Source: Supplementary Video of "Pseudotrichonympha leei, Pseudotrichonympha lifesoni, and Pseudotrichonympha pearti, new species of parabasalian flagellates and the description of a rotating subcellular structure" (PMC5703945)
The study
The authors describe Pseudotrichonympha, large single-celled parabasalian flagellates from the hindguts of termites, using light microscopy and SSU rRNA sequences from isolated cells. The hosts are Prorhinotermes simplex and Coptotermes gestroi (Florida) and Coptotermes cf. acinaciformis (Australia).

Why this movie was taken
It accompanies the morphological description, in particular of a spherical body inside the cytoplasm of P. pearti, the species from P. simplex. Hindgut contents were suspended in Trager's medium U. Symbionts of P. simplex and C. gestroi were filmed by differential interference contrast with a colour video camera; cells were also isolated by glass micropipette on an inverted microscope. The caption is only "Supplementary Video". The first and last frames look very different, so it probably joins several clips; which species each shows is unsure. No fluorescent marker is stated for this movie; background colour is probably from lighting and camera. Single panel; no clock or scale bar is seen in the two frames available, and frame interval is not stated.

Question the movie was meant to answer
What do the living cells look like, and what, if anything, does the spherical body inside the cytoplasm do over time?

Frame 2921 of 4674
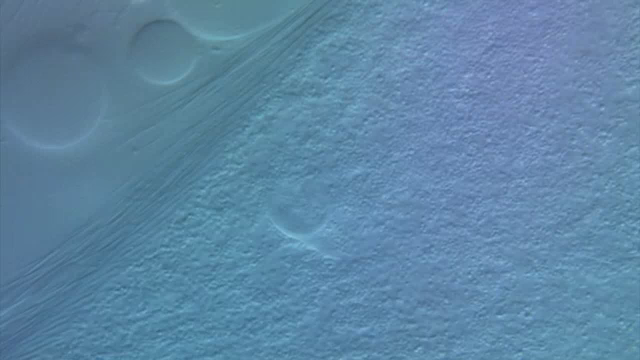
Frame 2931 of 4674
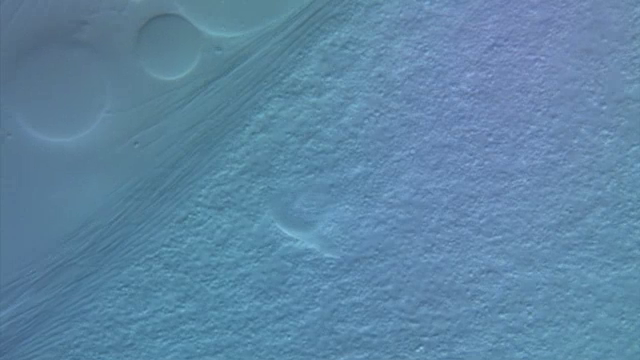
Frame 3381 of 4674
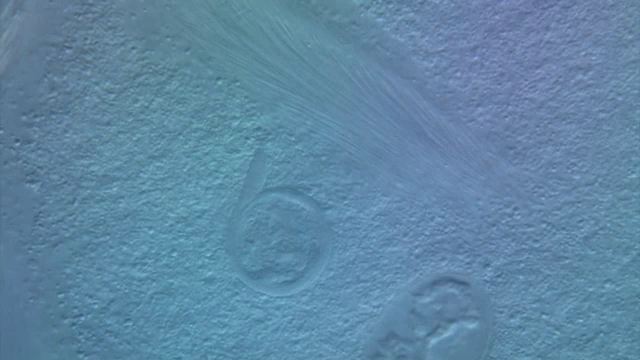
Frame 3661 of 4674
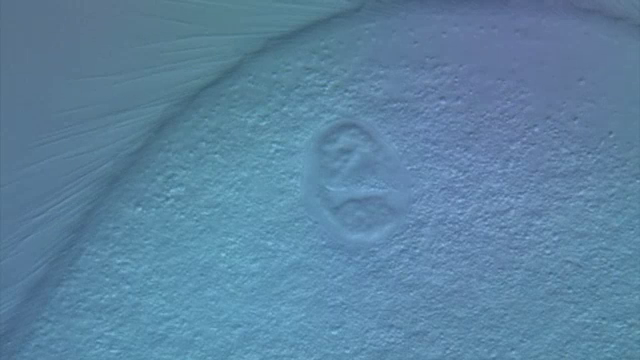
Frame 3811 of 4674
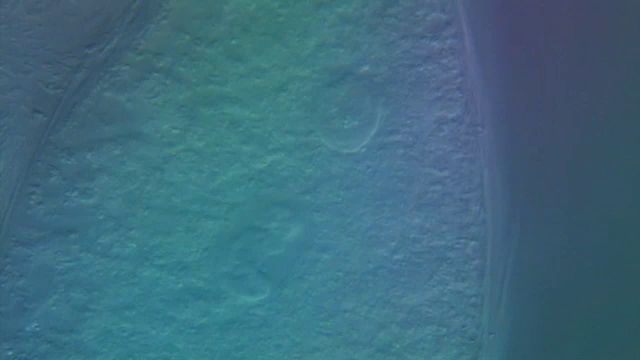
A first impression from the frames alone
The core of the spherical body rotates as one piece while its sheath, the nucleus and the cytoplasm stay still. Seen: lumps inside the core circle counterclockwise in this view while the rim, tail, nucleus and surrounding granules keep their places. One core pattern returns about every 100 frames, and in the next cell the core turns about 9 degrees per 8 frames while keeping its lump arrangement. The titled cell shows a recurring pattern about every 48 frames without a clear direction. A still nucleus in the same field argues against stage drift, refocusing or bulk streaming, and the steady outline argues against filling and emptying. Established: some devescovinid parabasalians have a rotary motor associated with the axostyle that turns the cell front. Inference: continuous rotation of an internal body needs a shear boundary around the core and a motor with a fixed sense. The core could be an organelle driven by its surroundings, or an engulfed or parasitic cell turning itself inside a vacuole.

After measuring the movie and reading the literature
A spinning ball inside a termite gut protist
Inside a single-celled termite gut symbiont a ball-shaped body turns steadily within a fixed outline while the nucleus and cytoplasm stay in place, clearly so in two of five filmed living clips; the source paper already reports this rotation and names the body the rotatosome.

Pseudotrichonympha pearti carries one spherical body in its cytoplasm. The first reader saw its core turn inside a still sheath. The movement is real, but it is the titled finding of the source paper, so as a discovery it scores low.

First, what is missing. No test here can show a motor, a membrane or the true handedness: that needs electron microscopy, inhibitors and a known frame rate. Rotation is clear in two of the five living clips; a third is short, a fourth was filmed while focus was moving, and the titled cell is unresolved.

In the cell with the tailed body, 53 of 53 steps go counterclockwise, 21-33 degrees per 8 file frames, far above shuffled orders (0.57 against at most 0.17), and the result survives moving the assumed centre. The same picture comes back unrotated after about 104 frames, as that rate predicts. In the next cell 16 of 16 steps go the same way at 8-11 degrees and the lumps keep their arrangement. The nuclei and distant cytoplasm stay at zero, the tail region keeps its picture while the core does not, and the one fixed rotatosome does not turn. Drift, refocusing and DIC shading do not explain these two clips.

Three parts of the reader's account need narrowing. The still sheath is mainly the tail and outermost rim: turning extends to about 48 pixels in the first cell and 33 in the second, with a lag of about 2 degrees per step in the outer part. In the third clip, however, the outer ring shows no turning. Counterclockwise is not general: that third clip runs clockwise in 5 of 5 steps, which a view from the opposite pole would explain. And nearby cytoplasm in the two living cells fluctuates more close to the body than far away, in line with the turbulence the authors mention, though rim leakage is not excluded.

Circulating fluid inside a vacuole remains the serious rival: the outer lag and the authors' streaming in the rod favour it, the nearly flat profile opposes it. A parasite is weakened, not excluded, by the authors' Hoechst and cell-rupture results.

The paper states that the rotatosome rotates continuously, that its rod is stationary, and points to this video. All four figures and the supplement were checked. Only the measurements are added. Searches of open titles and abstracts found no later study.

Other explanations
Stage drift or whole-cell turning: still nucleus, tail and cytoplasm, about 1%. Refocusing through a helical structure: does not give 53 same-sense steps and return at 104 frames; about 2% for A and B, not excluded for D. DIC shading: nucleus and fixed body give zero with the same measure, about 1%. Temporal aliasing: only every 8th frame is available; extra whole turns not strictly excluded, about 3%. Fluid circulating in a static vacuole rather than a solid core: for it, the outer lag of about 2 deg in A and B, the authors' description of material streaming in the rod, and the loss of pattern match in A at two steps (c=0.22); against it, the nearly flat angular profile, preserved lumps in B and recurrence in A; about 25%. Parasite or engulfed cell turning itself: no DNA stain and loss on rupture argue against, neither decisive, about 7%. Drag by streaming cytoplasm: cytoplasm beyond the rim does not turn in A or B, about 3%. The rivals overlap, so these do not sum to one.

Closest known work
PMC5703945 (opened, passages around the rotatosome): same structure and same movie, rotation and stationary rod reported; what is left as new is only rates per file frame, radial profile, motion controls and opposite apparent senses. It cites a 1923 fixed-specimen sphere in P. sphaerophora, no rotation seen. No other paper was opened. PMC3601090, PMC8012604 (not opened): parabasalian descriptions; the abstract openings shown do not mention an internal rotating body. Rotary axostyle of devescovinids: background knowledge, no paper on it found. PMC6068192 (not opened): rotating Mycoplasma ghosts, a whole-cell phenomenon.

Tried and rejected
Went against the reading: angle matching in A fails beyond one step (c=0.22 at 16 frames, 0.08 at 24), perhaps from DIC shading, which is untested; C shows no turning at r 15-19 and only 5 of 7 steps at r 3-9, though its outline is not round and the centre may be off; D's subset does not beat its null; T gives no consistent rate or direction; outer lag in A and B speaks against perfect rigidity. The cytoplasm is not wholly still: step SD falls outward from the body, A 3.3 to 2.1, B 2.5 to 1.5, while the fixed cell is flat at 1.0-1.1. That fits the paper's turbulence, but rim leakage is not excluded and the fixed clip has lower contrast. Body diameter in Fig 3A,B reads by eye as roughly 15 and 18 um against bars, larger than the stated mean of 13 um; not pursued. Streaming in the rod was not measured. No frame rate, so no turns per second.

